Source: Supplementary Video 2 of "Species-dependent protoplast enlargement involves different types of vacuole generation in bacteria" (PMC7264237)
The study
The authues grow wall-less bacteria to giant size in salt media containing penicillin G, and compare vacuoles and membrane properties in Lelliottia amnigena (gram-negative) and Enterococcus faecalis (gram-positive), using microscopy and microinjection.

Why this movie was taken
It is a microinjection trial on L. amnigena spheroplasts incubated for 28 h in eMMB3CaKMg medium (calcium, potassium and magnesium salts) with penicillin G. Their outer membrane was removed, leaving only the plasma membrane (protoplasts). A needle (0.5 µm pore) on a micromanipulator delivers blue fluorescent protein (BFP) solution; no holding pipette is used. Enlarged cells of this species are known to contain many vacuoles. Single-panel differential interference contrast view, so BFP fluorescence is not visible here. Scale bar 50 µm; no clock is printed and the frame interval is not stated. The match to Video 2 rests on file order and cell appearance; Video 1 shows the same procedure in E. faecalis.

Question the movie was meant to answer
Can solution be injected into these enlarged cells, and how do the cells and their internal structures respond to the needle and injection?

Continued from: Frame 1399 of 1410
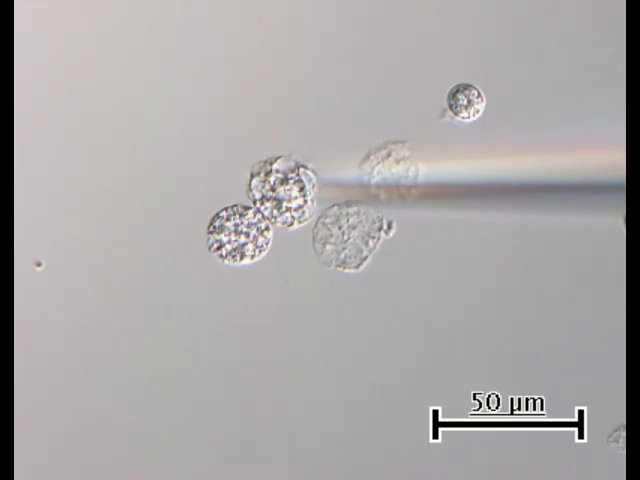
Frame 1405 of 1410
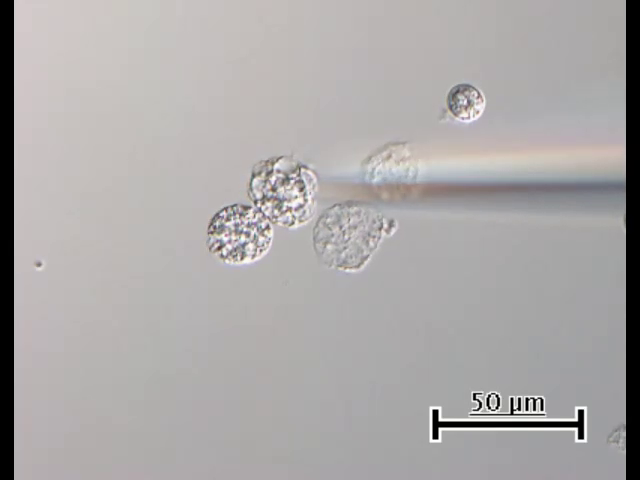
The target protoplast follows the needle more slowly, although the glass is still blurring further out of focus. It creeps only about 0.2 µm, close to the measurement limit, so the pull seen just before has weakened. Its membrane may have let go of the glass, or the remaining link may be a thin tether too fine or out of focus to see; a fluid bilayer can be drawn into such a tether with little pull on the cell body. The neighbour and the lower lysed body creep the same way by 0.1-0.2 µm, so gentle flow behind the needle could account for much of this movement. The cell does not recoil, so any release was gentle.

The upper lysed body still changes shape: its target-side edge advances about 1 µm along the needle while its far edge barely changes, so its residual membranes are probably being gathered or tilted by adhering glass.

The target's upper dome, needle-side pocket, notch and refractile contents persist. Its envelope has survived the needle's withdrawal so far without visible leakage, but BFP delivery remains unproven.

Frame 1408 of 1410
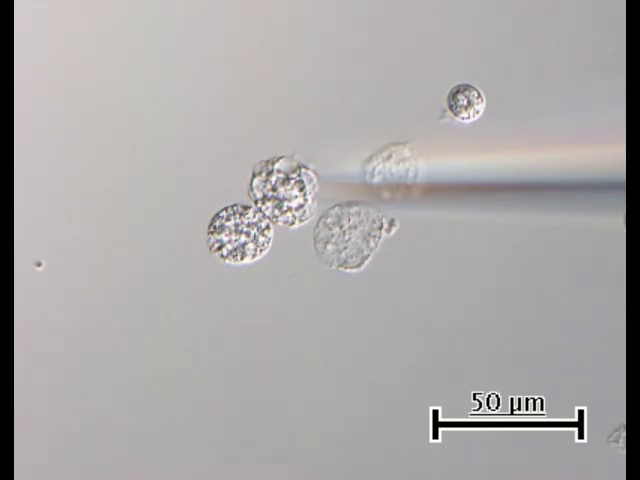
The target protoplast barely changes as this movie ends with the needle still withdrawing, so its plasma membrane is holding without a visible tear. It moves by no more than about 0.2 µm, so renewed towing is not established. It does not spring back either, leaving open whether the membrane has let go or a fine, unseen tether remains. The upper lysed body also moves by well under 1 µm, so the drag on its residual membranes has eased for now.

The target's upper dome, lobes, needle-side pocket and clear vacuoles persist, with refractile contents, while the neighbour stays round and finely granular. The target is still wider than it was at first contact, and its compartments remain coarser. It has therefore survived prolonged contact in a reorganised, enlarged state, probably through bending of its soft envelope and rearrangement or enlargement of its vacuoles. Survival and enlargement fit fluid entry followed by sealing, but also osmotic water uptake or flattening without entry of the tip, so BFP delivery remains unproven.

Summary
Penicillin G stops these *L. amnigena* cells from building a wall while membrane and cytoplasm keep growing, producing vacuole-rich spheres held by a plasma membrane alone. At frame 1 the target protoplast is round and finely granular, with the needle at its edge. It slides about 1.5 µm by frame 16 and keeps a shallow dimple at the tip. Around frame 135 its compartments beside the tip rearrange abruptly. From about frame 205 it slowly enlarges, its mean diameter rising from about 22 to nearly 24 µm by frame 877, and then stops; the untouched neighbour does not grow. A clear dome forms under the upper membrane by frame 538, a bump beside the tip collapses near frame 615, and lobes and large, foam-like compartments fill the cell by frame 877 and persist with little change from frame 1054. When the needle moves again (frame 1336), the dimple flattens, the upper lobe draws back nearly 2 µm and the contents shift. As the needle leaves focus, the cell is drawn back toward it (frames 1390-1399), then slows. It ends lobed but refractile, while the neighbour stays round and granular.

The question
The movie answers this partly. It does not show that solution entered: BFP is invisible here, and the tip's overlap with the cell margin could be indentation. It shows the cell's response more clearly. The target protoplast enlarges by about 8% in mean diameter, perhaps a quarter in volume if it stays spherical, and its compartments coarsen while its neighbour changes little. This supports a needle-related gain of fluid, by delivery or osmotic leakage, but flattening could enlarge the outline too, and one treated cell cannot separate them. In the companion *L. amnigena* movie (Supplementary Video 3), the tip lies well inside a held cell and a vacuole-like sphere beside it swells from about 14 to 20 µm; nothing so clear is seen here. The target survives prolonged contact and the start of withdrawal without visible lysis. Fluorescence images before and after injection would be needed.

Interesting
First, the target's fine compartments give way to large, clear ones (mainly frames 205-1054), partly in abrupt steps beside the tip (frames 135 and 615). Vacuoles may fuse or swell when the membrane is disturbed or outside solution enters. I am fairly sure of the coarsening, but not of its cause. Three-dimensional imaging with a membrane dye could test this, comparing BFP injection, buffer injection and contact alone.

Second, the cell enlarges and becomes lobed together. If it stays roughly spherical, its surface grows by some 17%, more than a bilayer can stretch, so membrane may come from folds or from vacuoles joining the plasma membrane. My confidence is moderate, because the height of the cell is unseen. Volume measurements and labelled vacuole membrane could test this.

Third, the target and upper lysed body move with the withdrawing needle (frames 1390-1399), and the lysed body narrows by frame 1408. Bare membrane may stick to glass and form tethers, but the neighbour and lower lysed body also creep the same way, so flow behind the needle contributes. Confidence is moderate for adhesion of the lysed body and low for the target. Coated needles, a membrane dye and tracer beads could test this.

